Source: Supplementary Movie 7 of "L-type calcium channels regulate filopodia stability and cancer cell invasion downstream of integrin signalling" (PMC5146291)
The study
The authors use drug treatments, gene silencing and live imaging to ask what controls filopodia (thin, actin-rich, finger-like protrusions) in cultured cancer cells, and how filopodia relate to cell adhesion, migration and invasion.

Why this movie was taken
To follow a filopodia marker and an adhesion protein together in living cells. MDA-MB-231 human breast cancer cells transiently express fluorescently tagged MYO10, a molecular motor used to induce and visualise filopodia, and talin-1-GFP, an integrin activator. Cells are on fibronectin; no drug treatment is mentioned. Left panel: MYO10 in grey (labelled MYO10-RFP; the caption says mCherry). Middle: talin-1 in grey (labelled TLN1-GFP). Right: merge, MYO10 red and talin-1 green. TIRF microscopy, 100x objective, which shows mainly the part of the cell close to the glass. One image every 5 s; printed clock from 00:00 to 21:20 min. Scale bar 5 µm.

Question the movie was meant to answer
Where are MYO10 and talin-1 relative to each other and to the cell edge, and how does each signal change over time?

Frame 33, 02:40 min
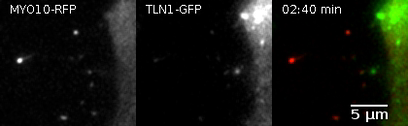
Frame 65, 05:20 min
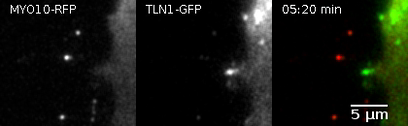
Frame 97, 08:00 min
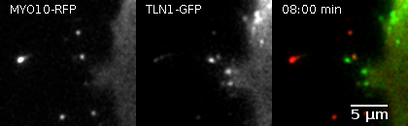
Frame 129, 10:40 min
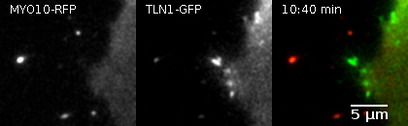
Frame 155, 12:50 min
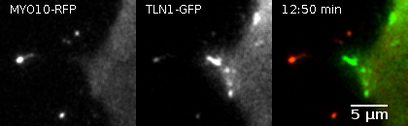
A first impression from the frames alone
A MYO10 cluster runs inward, pauses, leaves talin-1 behind and returns outward; the pause site becomes the dominant adhesion. Seen: the bright MYO10 cluster leaves the distant tip after 04:45, runs about 6.5 µm inward by 05:20, pauses, and splits at 06:35. One part goes back outward while talin-1 stays and brightens as MYO10 fades from it. That talin-1 spot elongates by 09:20 and becomes the strongest contact outside the original corner. Known: MYO10 can bind integrins through its FERM domain. Inference: the pausing cluster may have delivered or concentrated integrins that talin-1 then captured, so a rearward-moving cluster, not only a tip, could choose the adhesion site. The pause could equally have been caused by an adhesion already starting there, or two filopodia may overlap.

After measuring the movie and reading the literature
A returning filopodium motor cluster meets a pre-marked site
In one event in one cell, a bright cluster of the motor MYO10 ran back along a filopodium, stopped for about a minute where a small MYO10 dot already sat, then mostly went back out while talin stayed and grew into an adhesion; what caused the talin growth is untested.

Untested first: whether the cluster caused the adhesion. There is one event in one cell, no integrin or actin label, and no other talin movie.

What is seen is clear. A distal MYO10 cluster left its tip after 04:45, covered 6.4 µm by 05:20 and 7.1 µm by 05:30, stayed until about 06:30, split at 06:35, and most of it was back at the tip by 07:05 with its integrated signal largely conserved. Talin at the stop grew as MYO10 drained away and became the strongest contact in the region searched, outside the original corner.

The reader missed that the stop was already marked. A small MYO10 dot sat within a pixel of it from frame 1, nearly five minutes earlier. Its talin-channel signal is no higher, relative to MYO10, than at other dots, so a pre-existing adhesion is not proven; but the cluster did not choose a blank place.

Counts then weaken the idea that the visit matters. Six of seven talin contacts examined had MYO10 first and lost it as talin rose; the distant cluster visited only one of the six. Six later stays of this cluster nearer the tip left no stable talin. Two counts also weaken my own reading: one contact, (101,71), showed talin without a visible MYO10 dot, and only four of ten early dots became talin-dominant. A dot marks a place; it does not predict an adhesion.

Timing is the remaining hint. The dot was quiet for minutes, and talin rose after arrival, but the delay depends on bleed-through correction: 25 s with a weak one, 60 s with a stronger one. The firm rise coincides with a step at frame 79 in which MYO10 also jumped, so another spot joining, or the filopodium dropping into focus, may explain that step. Several spots crowd the site then, and overlapping filopodia remain possible.

The inward speed exceeds published retrograde patch speeds (31-84 nm/s), suggesting recoil; the return fits motor transport. Both are inferred. Two other movies gave no out-and-back run; Movie 4 has one 3.8 µm run with no return seen.

The source paper reports the core from this movie: talin moves with MYO10 spots, and MYO10 leaves the growing talin structure. Fig. 8b marks two later examples, not this one. What is left as new is a single dramatic instance, with an untested hint that inward MYO10 traffic can wake a quiet site.

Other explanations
1) The cluster chose the site and delivered integrins (reader's strong form): ~7%. For: talin rises after arrival. Against: site pre-marked; firm talin rise up to 60 s late; 0 of 6 later stays left talin; no integrin label; PMC8456781 finds MYO10 FERM not needed to transport integrin.
2) Arrival triggered a dormant contact: ~30%, overlapping with the best explanation. For: ~5 min quiet, then growth. Against: 1 event; 5 of 6 similar contacts matured without it; the firm rise matches the f79 jump rather than the arrival.
3) Overlapping filopodia, so the split is spots crossing: ~25-30%. For: two talin foci at f76-78; several MYO10/talin spots at x=81-91 in f79-85. Against: conserved cluster leaving and returning along one path.
4) Bleed-through creates the talin: <3% for the adhesion (talin grows as MYO10 falls); likely for much of the talin before f79.
5) Focus or depth change at f79: ~20% for that step only.

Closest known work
PMC5146291 (source, passages read): same handoff; no inward run described. Nearest overall.
PMC6689027 (passages read): nearest for the run. MYO10 patches move tip to base at 31 ± 5 nm/s, 84 ± 22 nm/s with a formin inhibitor, possibly by detachment of MYO10-bearing actin; tip MYO10 refills in minutes. Here faster, ending at a later talin site.
PMC5651867 (passages read): tip retracts, then extends again from a site with integrin-β1, vinculin and Arp2/3, in a new direction; here the cluster returns to the old tip.
PMC6345628 (passages read): paxillin tip, then shaft, then focal adhesion on lamellipodial advance.
PMC4167701 (passages read): β3-integrin shaft adhesions mature near the lamellipodium; no MYO10.
PMC8456781 (passages read): MYO10 FERM activates but is not needed to transport integrin.
PMC5077179 (opened, one passage returned).
Left as new: one fast out-and-back run of a conserved cluster that stops on a MYO10-marked site where talin then grows.

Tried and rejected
Kymograph band y 62-84 missed the path; redone at y 50-66. Talin enrichment above other dots before arrival: not supported. Bleed-corrected onset: depends on the correction, f72 or f79. Dots predict adhesions: only 4 of 10. A stay is enough: 0 of 6. Membrane overrun as trigger: edge arrived ~80-100 frames later. Same out-and-back run in Movies 3 and 4: none. Not run: Movies 5 and 6 (drug-treated, no talin).

